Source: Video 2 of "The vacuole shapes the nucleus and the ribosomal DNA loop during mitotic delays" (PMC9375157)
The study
The authors arrest Saccharomyces cerevisiae before anaphase (mid-M), mainly with nocodazole, which depolymerises microtubules, and use fluorescence microscopy to study the shape of the rDNA array, which lies on the right arm of chromosome XII, and of the nucleus.

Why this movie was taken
It follows two chromosome sites and the rDNA over time in a living, mid-M arrested cell. TetR-YFP (green) binds two tetO arrays, one at the centromere-side flank of the rDNA (tetO:450) and one near the right-arm telomere (tetO:1061). Both have the same colour; unbound TetR-YFP gives diffuse green in the nucleoplasm. Net1-eCFP (shown in red) marks the rDNA. Left panel: TetR-YFP; middle: Net1-eCFP; right: merge. Widefield epifluorescence, 59 frames, one every 10 s; the clock (min:s) runs from 00:00 to 09:40. Scale bar 2 µm.

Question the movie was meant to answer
How do the two tagged chromosome sites and the rDNA behave over time, relative to each other, in an arrested cell?

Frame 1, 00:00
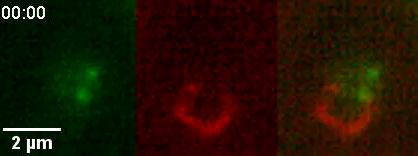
In this budding yeast cell, chromosome XII carries the rDNA, about 100–200 tandem repeats, on its right arm, where Net1 binds and helps organise the nucleolus. In other work, the array is a loose puff in interphase and becomes an ordered arc or line in mitosis; in nocodazole arrest condensin helps form a long loop, while the nuclear envelope keeps expanding around the nucleolus (PMC10298490). The cell is held before anaphase, presumably by nocodazole: without microtubules the spindle checkpoint keeps cohesin intact, so sister chromatids stay paired and each tagged site should normally appear as one spot. Spindle pulling should be absent, so motion would reflect chromatin dynamics, nuclear shape change and tethering. The experiment asks whether the array's centromere-side flank and the distal arm move together or independently of the rDNA.

At the start, the rDNA is already extended: Net1 traces an open, uneven loop about 2 µm across, nearly 4 µm along its contour, brightest along its far bend and faint toward the ends. TetR-YFP marks two separate loci roughly 0.9 µm apart. One sits beside one end of the loop and is probably tetO:450; the other, farther from the array, is probably tetO:1061, though the shared label cannot prove this. Free TetR-YFP shows nucleoplasm around the spots and beyond the loop's mouth. It is dimmer, though not absent, inside the loop, so that space may not be ordinary nucleoplasm.

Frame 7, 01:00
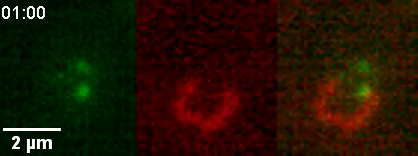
The two tagged sites are moving differently while the rDNA keeps its overall form. The locus beside the loop's end shifts only about 0.1–0.2 µm and stays at that end of the Net1 signal, overlapping it slightly. This strengthens its assignment as tetO:450, where unique sequence joins the array. The outer locus, probably tetO:1061, holds its place for the first half minute, then swings by roughly 0.4–0.5 µm. Their separation narrows to about 0.5–0.6 µm near 00:50 and returns to nearly 0.9 µm by 01:00, so the closer approach was brief.

With spindle pulling presumably absent, this motion probably reflects thermal and ATP-dependent chromatin fluctuations. The distal arm seems freer than the flank, which is held by its continuity with the massive array. The outer spot also dims and blurs around 00:40–00:50, suggesting movement in depth, so part of the narrowing may be projection. The Net1 loop flexes slightly but stays open, with no sign of collapse.

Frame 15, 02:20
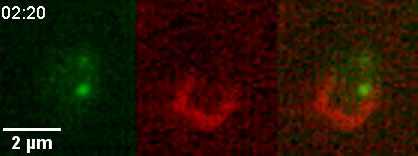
The distal arm makes a second back-and-forth excursion while the array's flank stays put, which fits confined fluctuation better than steady, directed pulling. The two loci remain about 0.75–0.95 µm apart until 01:40, close to roughly 0.6 µm at 01:50 and are nearest, about 0.5 µm, at 02:00, when their blurred spots almost merge. They part to about 0.7 µm at 02:10 and about 1 µm by 02:20. Nearly all of this comes from the outer locus, probably tetO:1061; the presumed tetO:450 wanders only about 0.1 µm beside the same end of the rDNA. The outer spot is still distinct at 01:50, so lateral movement probably contributes, but it dims at 02:00 and again at 02:20. It therefore probably also moves in depth, and the true distance may be larger than it looks.

The Net1 loop keeps its span and open mouth, so the distal arm can move without the array being dragged along or refolded. At 02:20 Net1 fades at the end near tetO:450; local bending out of focus could explain this, and one noisy frame does not show shortening. Neither locus visibly splits, consistent with maintained cohesion.

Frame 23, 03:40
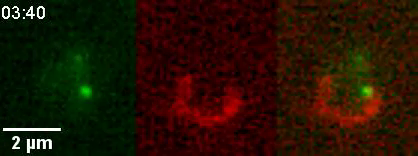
The distal arm now appears to move mainly in depth, while the rDNA flank comes into sharper focus. The outer locus, probably tetO:1061, loses its distinct spot from 02:30. It gives only diffuse or patchy signal until 03:30, then reappears as a faint point at 03:40, about 1.2 µm from the presumed tetO:450. Its return argues against permanent bleaching or loss of TetR from the array. Over the same time the flank spot brightens by roughly half, so the two sites lie at different depths, and a small focus shift or nuclear tilt may add to the distal arm's own motion. Noise and diffuse nucleoplasmic TetR-YFP could hide a weak spot, so its path in between is unknown.

The flank locus stays compact, shifting only about 0.1 µm beside its end of the rDNA. Known chromosome structure suggests why: roughly 590 kb of unique sequence separates the rDNA from tetO:1061 (map in PMC10298490), probably giving the distal site slack that the flank lacks.

Net1 is visible again near tetO:450 from 02:30, so the fading at 02:20 was not lasting shortening. The loop's bend flexes between pointed and rounded, and its mouth widens slightly: the gap from the flank to the loop's other tip is now about 1.35 µm, from nearly 1.2 µm at the start, with no clear change in contour length.

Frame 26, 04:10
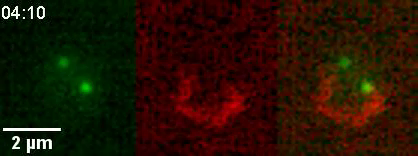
The distal arm comes back into focus and swings sideways across the mouth of the rDNA loop, again without taking the array along. The outer locus, probably tetO:1061, is still diffuse at 03:50 and 04:00, when it lies about 0.9 µm from the presumed tetO:450. By 04:10 it is a compact spot about 1.15 µm away, having shifted some 0.4–0.5 µm toward the side of the loop's other end in a single 10 s step. Its sharpening strengthens the view that it left the focal plane earlier, with the TetR-bound array intact. The abrupt, direction-changing steps still suit a flexible chromatin segment fluctuating in the nucleoplasm, though one large step cannot exclude a brief active push.

The flank moves only 0.1–0.2 µm and stays at its end of the Net1 signal. The loop's bend becomes more pointed at 04:00–04:10, within its earlier flexing, and its mouth remains open. Both loci are single compact spots at 04:10, consistent with continued cohesion, although sisters closer than the resolution limit would look the same.

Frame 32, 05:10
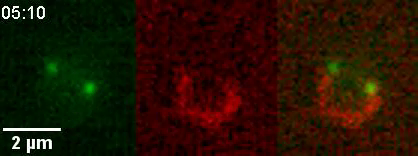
The distal arm drifts toward the rDNA loop's other end, giving the widest separation between the two loci so far. The outer locus, probably tetO:1061, alternates between a discrete spot (04:30, 04:50) and a blur (04:20, 04:40, 05:00), probably because it fluctuates in depth. It steps back and forth until 04:40, then moves outward and is a compact spot again at 05:10, about 0.3 µm from that end of the Net1 signal. The gap grows unevenly from 1.15 to nearly 1.5 µm, with the presumed tetO:450 contributing only about 0.1–0.2 µm.

The array's telomere-side end probably lies there, so the distal arm may be exploring space around its own point of exit. Nearness in projection does not show contact, however, and the long intervening DNA would allow a chance approach.

Net1's bend rounds from its pointed form, clearest at 05:00, and the loop opens further: its far tip moves away from the flank, from about 1.35 to 1.5 µm, while the contour stays nearly 4 µm long. The array therefore unbends rather than stretches. The opening goes with the distal arm's slow shift to the same side, so both could reflect one change in nuclear shape or tilt, although the array does not follow the arm's individual steps.

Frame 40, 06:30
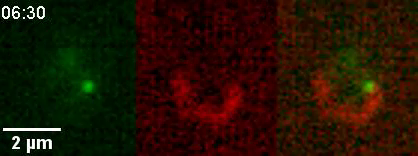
The distal arm lingers near the rDNA loop's other end for nearly a minute, comes closest at 06:00, then swings away quickly, so its closeness there was not a lasting attachment. The outer locus, probably tetO:1061, stays within about 0.2 µm until 05:50, apart from blurring at 05:30, and the gap to the presumed tetO:450 peaks near 1.7 µm at 05:40. At 06:00 it has stepped almost 0.5 µm toward the loop and lies about 0.2 µm from the Net1 limb. By 06:20 it has moved about 1 µm, out past the loop's mouth into the nucleoplasm, and at 06:30 it is a diffuse patch about 1.2 µm from the flank, probably drifting out of focus. Pausing and then moving suits a flexible chromatin segment exploring its surroundings, although a transient contact that let go is possible.

The flank stays within about 0.15 µm. Its spot looks elongated at 06:00 but is compact again by 06:20, so motion or brief sister stretching is possible, but lasting separation is not supported. Net1 gathers into a brighter patch near the flank at 05:40–05:50, then evens out along that limb, perhaps through local bending or focus. The loop's mouth stays widened, at about 1.55–1.65 µm, and does not close when the arm swings away.

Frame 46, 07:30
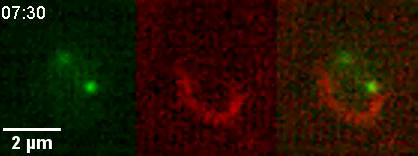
The distal arm settles into a quieter phase in the nucleoplasm beyond the rDNA loop's mouth. The outer locus, probably tetO:1061, returns as a discrete spot at 06:40, so its blurring at 06:30 was probably another brief change in depth. It then stays within about 0.3 µm, drifting back slightly from the loop after 07:10, and the gap to the presumed tetO:450 runs from about 1.1 to 1.35 µm. The same chromatin that crossed almost 1 µm earlier can thus also linger, this time well away from the array's other end. Lingering therefore does not require contact with the rDNA.

The flank again shifts only about 0.1 µm and remains one spot. Net1 shows a pointed bend at 07:20, then a smoother, thinner arc at 07:30, with the limb near the flank splayed slightly outward. As the distal locus hardly moved during that change, the array probably flexes on its own, although focus may contribute to the thinning.

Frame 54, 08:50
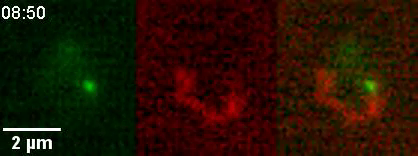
The distal arm keeps fluctuating beyond the mouth of the rDNA loop, then probably moves out of the focal plane again. The outer locus, probably tetO:1061, remains discrete until 08:10, shifting only about 0.1–0.3 µm between frames and lying about 1.3–1.5 µm from the presumed tetO:450. From 08:20 it gives only a diffuse haze, which at 08:50 can hardly be told from free nucleoplasmic TetR-YFP, so its position is now unknown. Its earlier returns make a change in depth likelier than loss of TetR from the array.

The flank stays within about 0.1 µm and in focus, so a focus shift of the whole nucleus is unlikely. Its slight elongation at 08:10 and 08:50, with a rounder spot between, is too brief to show sister separation.

Net1 passes from a patchy loop to a smooth arc at 08:20–08:40, then looks denser along both limbs at 08:50. Such reversible unevenness probably reflects local bending and noise; the open loop persists without shortening.

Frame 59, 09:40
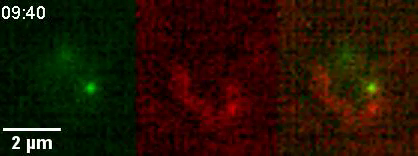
The distal arm is still mobile as the movie ends, and the rDNA remains an open loop, now wider at its mouth than at the start. The outer locus, probably tetO:1061, re-emerges as a faint spot at 09:00, supporting the idea that it had only moved in depth. It shifts almost 0.5 µm toward the loop's other end by 09:10, drifts back, blurs at 09:30 and is faint again at 09:40. Its gap to the presumed tetO:450 runs from about 1.35 to 1.6 µm, ending near 1.45 µm.

The flank moves no more than about 0.1 µm and is compact again, so its elongation at 08:50 was not lasting sister separation. Net1 thins along the bend at 09:40, but noise, bleaching or focus could explain this.

Over nearly ten minutes the rDNA unbends slowly: the gap from the flank to the loop's other tip has grown from about 1.2 to 1.7 µm with little change in contour length, by real opening or by tilt of the loop. The flank keeps its place at the loop's end as the two shift together by some 0.3–0.4 µm. The distal arm's typical 10 s step is about three times the flank's, and its fast swings do not drag the array. Its slack probably explains this, while continuity with the rDNA and perhaps further tethering restrain the flank. One cell cannot show what maintains the loop, and the locus identities remain inferred.

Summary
In this mid-M arrested yeast cell, the rDNA of chromosome XII forms a long-lived loop that slowly opens, while the chromosome arm beyond it moves freely. Net1 traces a loop about 2 µm across and nearly 4 µm along its contour from 00:00 to 09:40. Its bend flexes between pointed and rounded, but it neither collapses nor clearly shortens. Its mouth widens: the gap from the flank to the loop's other tip grows from about 1.2 to 1.7 µm, mostly between 02:30 and 07:30. The presumed tetO:450 stays by one end of the loop, moving 0.15 µm or less between frames, and shifts slowly with it by 0.3–0.4 µm.

The presumed tetO:1061 starts about 0.9 µm away and approaches to about 0.5–0.6 µm near 00:50 and 02:00. It blurs out of focus from 02:30 and reappears by 03:40. It then nears the loop's other end (05:10), lies about 1.7 µm from the flank at 05:40, comes closest to that end at 06:00, and crosses about 1 µm of nucleoplasm by 06:20. It ends about 1.45 µm from the flank. With spindle pulling presumably absent, thermal and ATP-dependent chromatin fluctuations probably drive this. Neither locus shows lasting splitting, consistent with maintained cohesion.

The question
The movie answers this partly. On the scale of tens of seconds the distal site moves independently of the rDNA and its centromere-side flank: its typical 10 s step is about 0.2 µm against 0.07 µm for the flank, and the steps are not correlated. The flank stays with its end of the array. Comparing 00:00, 02:00, 05:10 and 07:30 shows this best; the swing between 06:00 and 06:20 shows that a large move does not refold the array. Over minutes, independence is less clear, because the loop opens while the arm shifts toward its far side.

Locus identities are inferred from a shared label, depth is unmeasured, and the distal spot is lost at times. One cell cannot show how general this is or what maintains the loop.

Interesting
First, free TetR-YFP is dimmer inside the loop than beyond its mouth, so the rDNA may border a nuclear indentation. In Video 6 of the same study, similar loops curve around a round Sec61-bounded body with little TetR, and the vacuole is reported to occupy this space (PMC10298490). Confidence is moderate, as this movie has no membrane marker. Nuclear envelope and vacuole markers imaged in three dimensions in such a time-lapse would test it.

Second, the flank moves much less than the distal site. Continuity with the massive array could suffice; tethering by Heh1 and Nur1, which anchors rDNA to the nuclear envelope (PMC8363623), could add. The loop itself is reported not to depend on that tether (PMC10298490), so it need not hold the flank. The difference is fairly certain, the cause is not. Three-dimensional tracking in *heh1* or *nur1* mutants, with an equally placed locus on another arm as control, would help.

Third, the loop opens at nearly constant length as the distal site relocates and lingers near its other end around 05:10–06:00. The opening outlasts the arm's swing away, so a pull by the arm is not the simplest cause; envelope or vacuole reshaping, nuclear rotation or tilt could explain both. The widening in projection is well supported, its cause is not. Many three-dimensional tracks with a differently coloured telomere-side rDNA flank and a spindle pole body reference, with and without ATP depletion, would separate these.

